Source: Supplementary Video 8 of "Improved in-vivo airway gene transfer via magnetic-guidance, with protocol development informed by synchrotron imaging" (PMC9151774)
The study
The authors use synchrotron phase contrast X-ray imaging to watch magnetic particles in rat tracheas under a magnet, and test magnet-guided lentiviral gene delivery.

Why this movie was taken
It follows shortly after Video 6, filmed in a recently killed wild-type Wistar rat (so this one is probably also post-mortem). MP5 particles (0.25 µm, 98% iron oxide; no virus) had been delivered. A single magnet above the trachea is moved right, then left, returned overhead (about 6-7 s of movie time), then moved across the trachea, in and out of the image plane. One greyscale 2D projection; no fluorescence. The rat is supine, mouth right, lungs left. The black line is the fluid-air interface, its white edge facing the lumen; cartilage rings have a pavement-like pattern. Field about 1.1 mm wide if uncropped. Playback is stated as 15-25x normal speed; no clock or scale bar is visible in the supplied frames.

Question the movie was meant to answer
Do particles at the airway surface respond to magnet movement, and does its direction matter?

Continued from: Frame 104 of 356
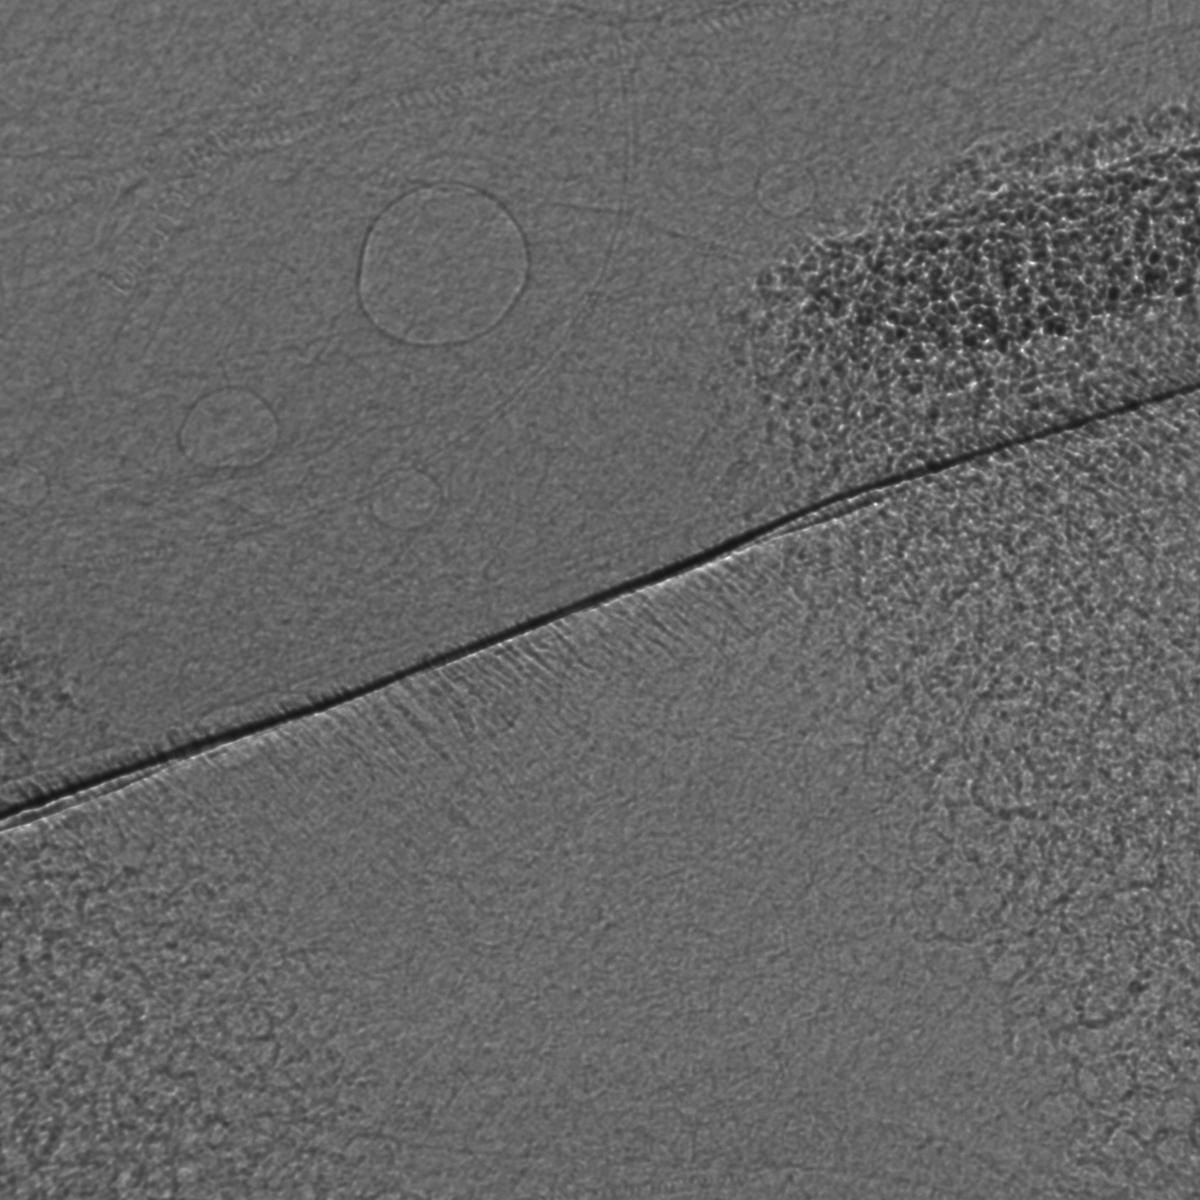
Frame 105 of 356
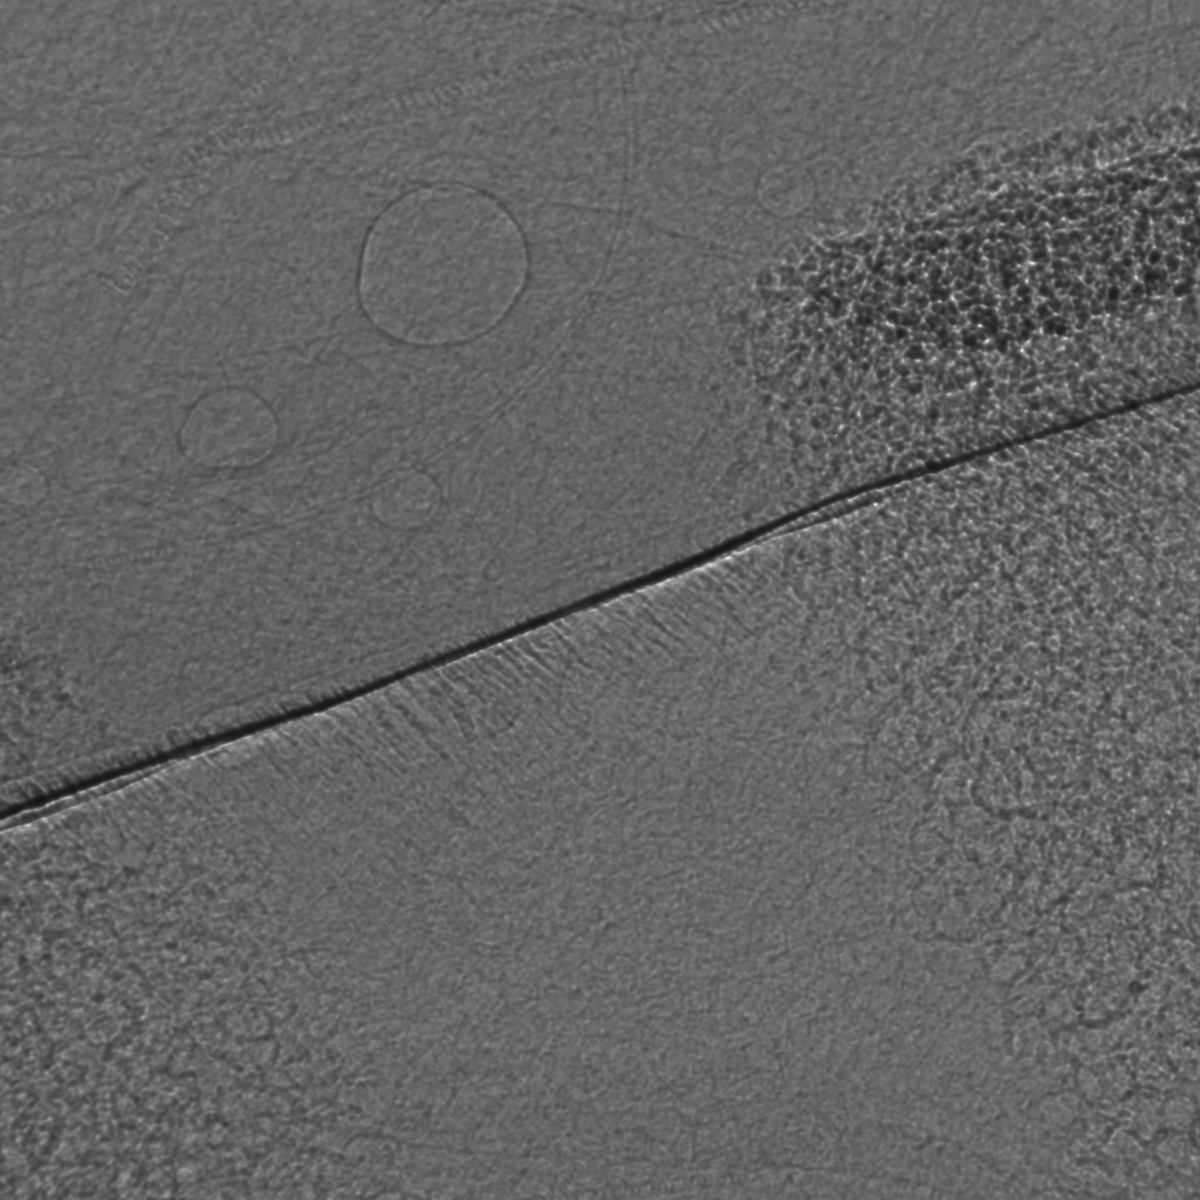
The MP5 chains hold their oblique pose over this single-frame step. Between the rings their free tips still lean toward the mouth and their upper ends toward the lungs, with no change in angle beyond frame-to-frame noise. That fits the slowing of the swing in the last interval: the chains have probably come close to alignment with the local field, though one step cannot show whether the magnet has stopped or is just moving slowly. No chains visibly detach or slide along the wall, so they remain held at the surface even while tilted.

The air-fluid interface and cartilage also stay in place. Near the edge of the mouthward ring, a thin second line still splits from the lumen side of the interface in both frames. It is probably a fluid edge at another depth across the curved trachea, superimposed by projection, which suggests the liquid surface is not equally high across the airway's width.

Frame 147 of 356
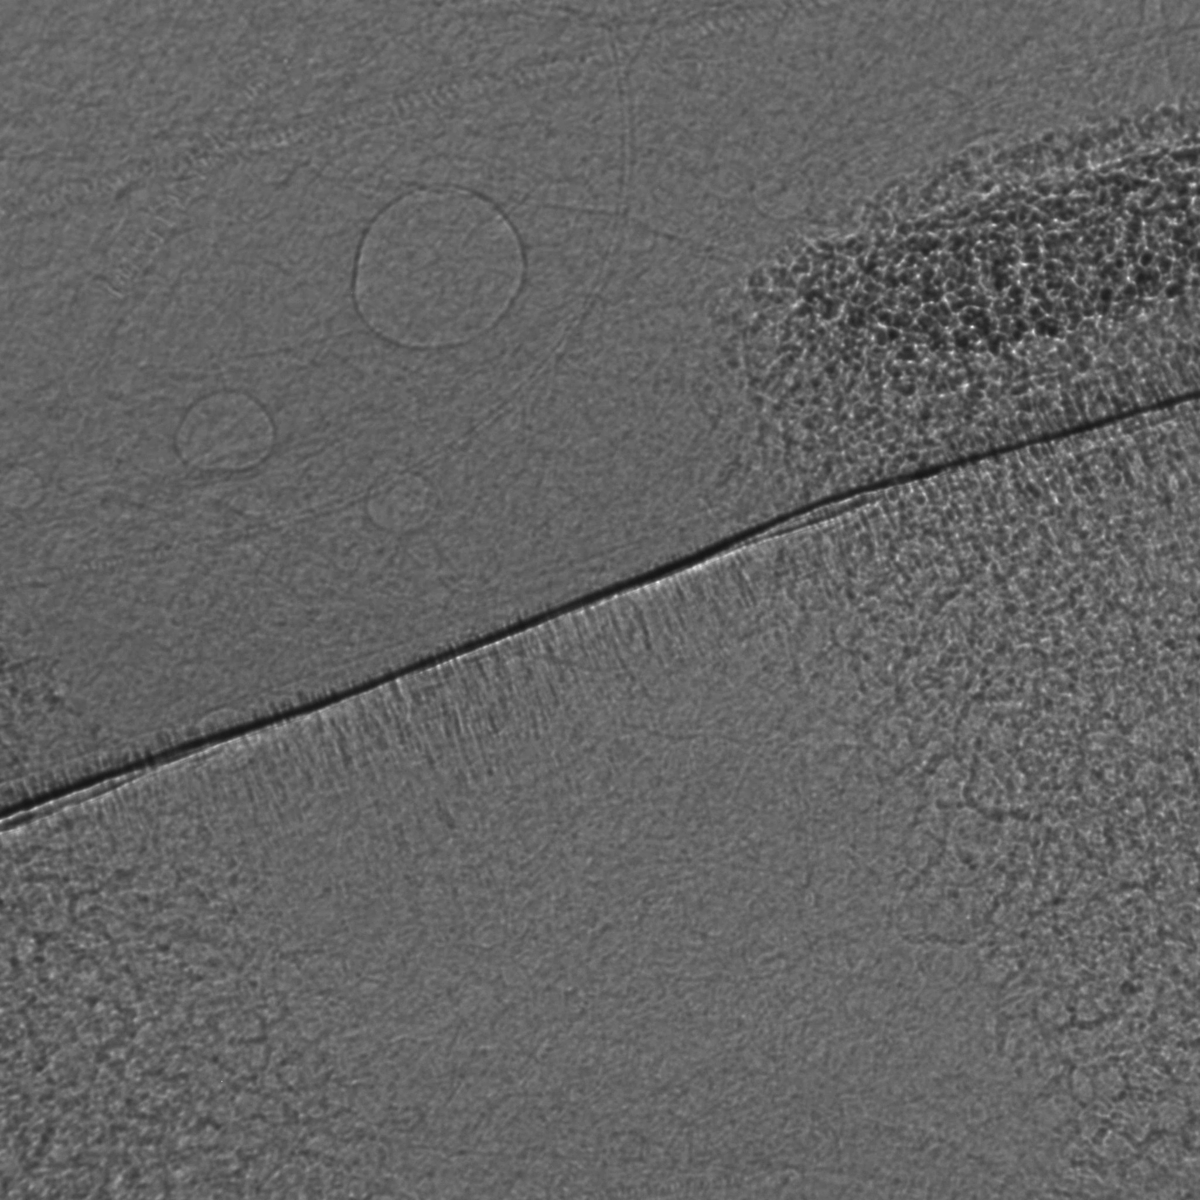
The MP5 chains stand up for a second time, now from their mouthward lean, as expected if the magnet travels back from the lung side to overhead. Between the rings they are still oblique early on, then swing steep over roughly the next third of the interval and stay close to perpendicular to the wall. Chains beneath the mouthward ring rise over the same period. Field direction therefore sets chain angle reversibly from either side. The same spacing of bristles reappears as before the mouthward lean, shifted lungward by only about 6 µm by the time they are upright, much like the wall's own drift. Most chains have thus pivoted in place rather than slid.

As the chains rise, bristles become clearer on the tissue side of the air-fluid interface beneath the mouthward ring. The interface there moves into the lumen by about 7-8 µm in step with the swing, then stays put. This recovers most of what was lost during the mouthward lean. It is smaller than the rebound from the nearly flat lungward tilt, as expected if liquid displacement scales with how far the chains tilt.

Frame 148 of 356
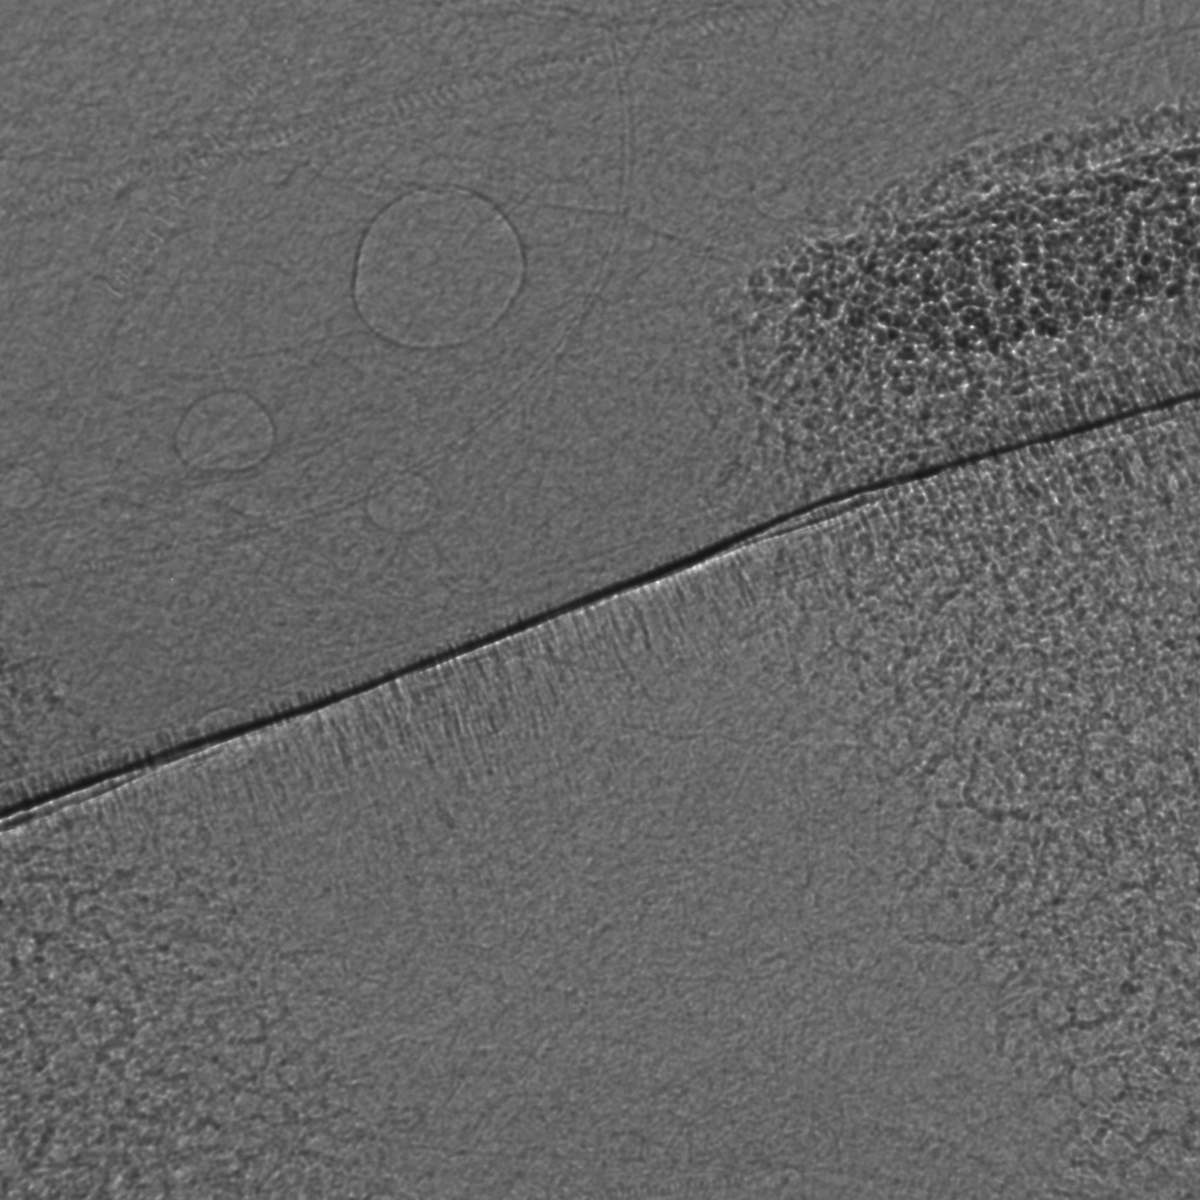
The MP5 chains hold their upright pose over this single-frame step. Between the rings and beneath the mouthward ring they stay roughly perpendicular to the wall, and the bristles on the tissue side of the air-fluid interface persist, with no change beyond frame-to-frame noise. This fits chains already aligned with a magnet back near overhead, though one step cannot show whether it has stopped. No chains visibly detach or slide.

The interface and cartilage also stay in place, so the liquid film shows no further adjustment. The thin second line near the edge of the mouthward ring, noted when the chains leaned, is still there with them upright, and a similar one lies near the lungward ring. Uneven liquid height across the airway, if that is what these lines show, therefore does not require tilted chains; it probably reflects how the film sits on the curved, ring-supported wall.

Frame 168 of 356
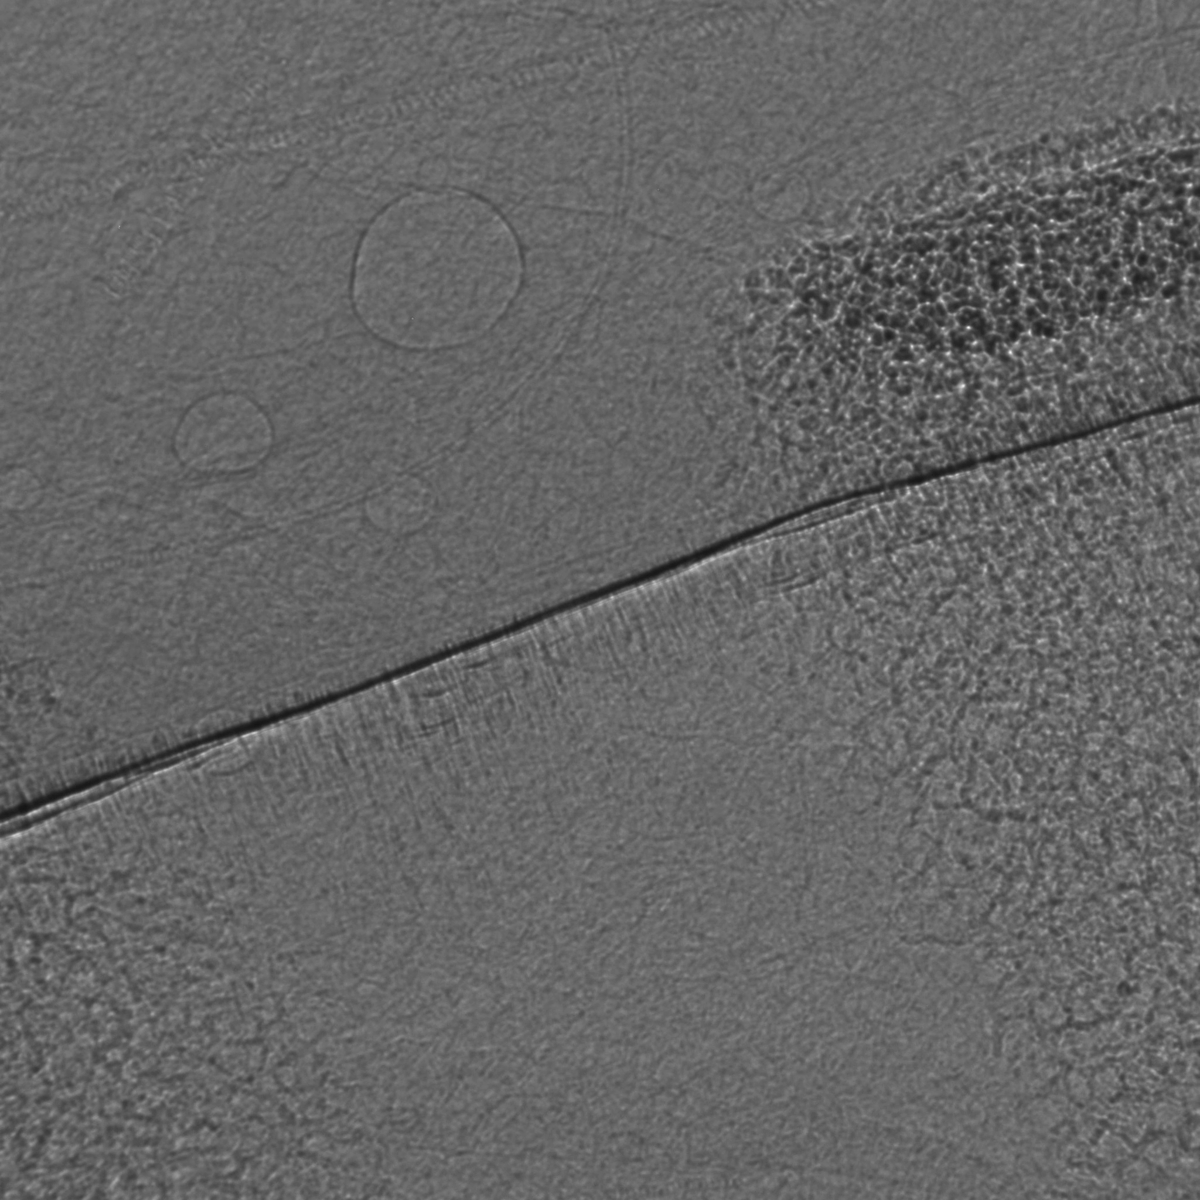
The liquid film swells into the lumen while the MP5 chains stay upright. Beneath the mouthward ring, the air-fluid interface moves lumenward by about 8 µm, peaks roughly halfway through the interval, then starts to fall back. The chains between the rings hold their angle, roughly perpendicular to the wall, and reach about as far into the lumen, though they look less regular. Film height can therefore change without a visible change in chain angle. A stronger or more direct pull on particles in the film as the magnet settles overhead, its stated return being at about this time, is a possible cause. The late fall may mark the start of its movement across the trachea.

Small curved streaks, nearly parallel to the wall, strengthen among the chains, near the edge of the mouthward ring and in the main cluster, where faint ones were already present. They persist, so they are not flicker. They are probably contours of the swollen liquid or particle clumps; this projection cannot distinguish these.

Bristles on the tissue side of the interface persist, and the population shows no net travel along the airway beyond the wall's slow drift.

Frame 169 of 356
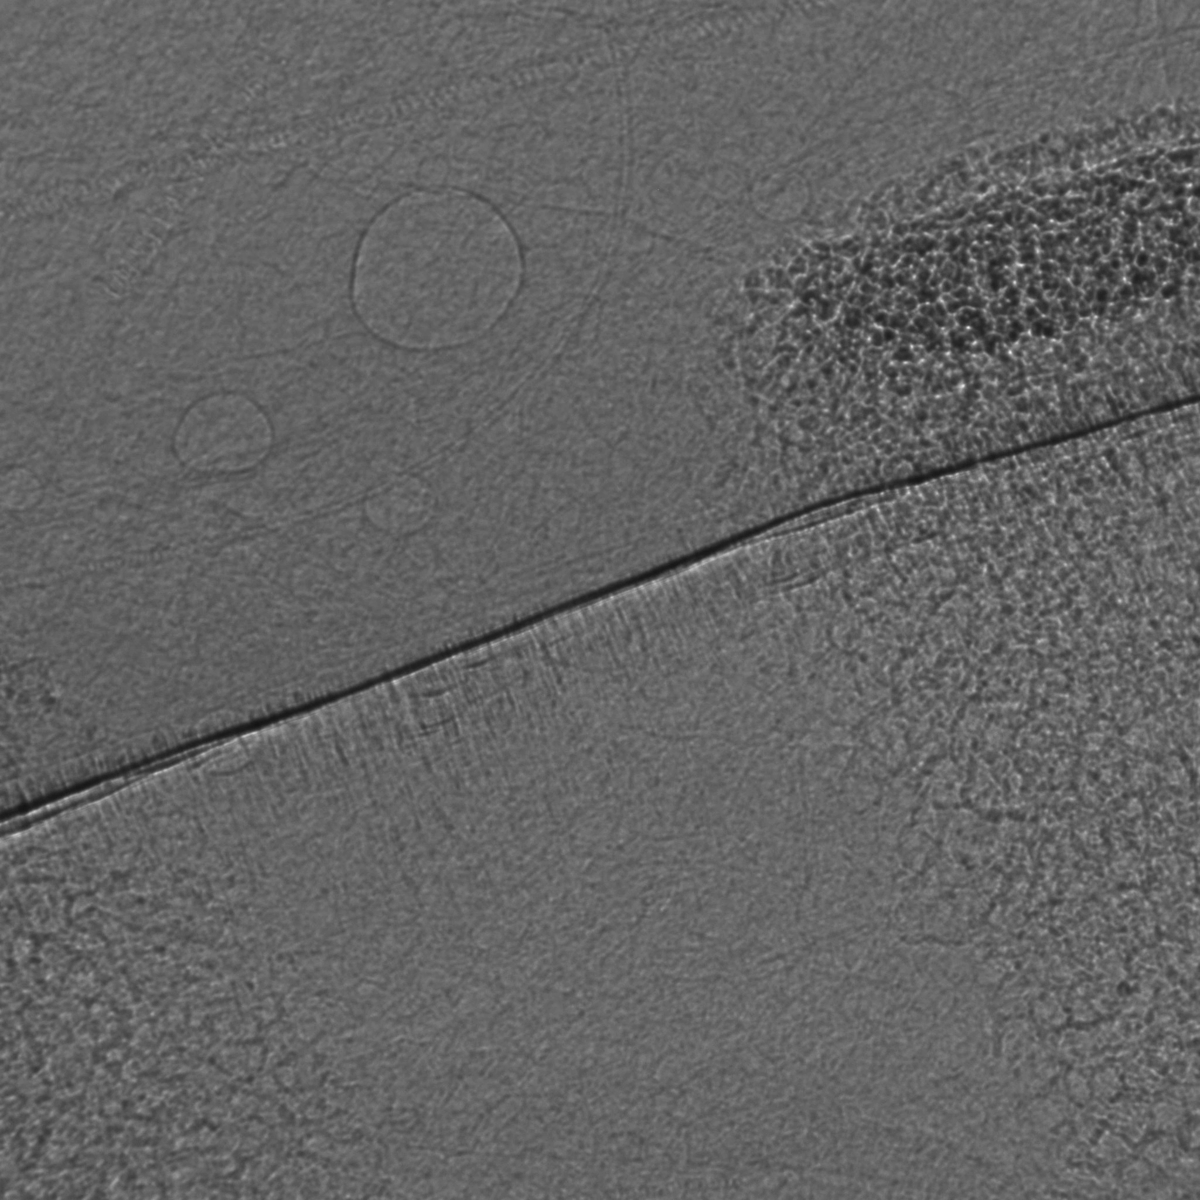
The liquid film is retreating while the MP5 chains change little over this single-frame step. Beneath the mouthward ring, the air-fluid interface moves toward the wall by just over 1 µm, continuing its recent fall. Between the rings the chains remain roughly perpendicular to the wall, with any change of tilt about one degree or less and no new lean toward mouth or lungs that can be told from noise. The small curved streaks near the edge of the mouthward ring and within the main cluster keep their place and shape, as do the bristles on the tissue side of the interface.

The cartilage stays put, so tissue motion cannot explain the film's shift. If the magnet is starting across the trachea, the film is responding before any tilt out of the image plane becomes obvious, perhaps because the pull on particles within it is already changing. No chains detach or slide along the airway.

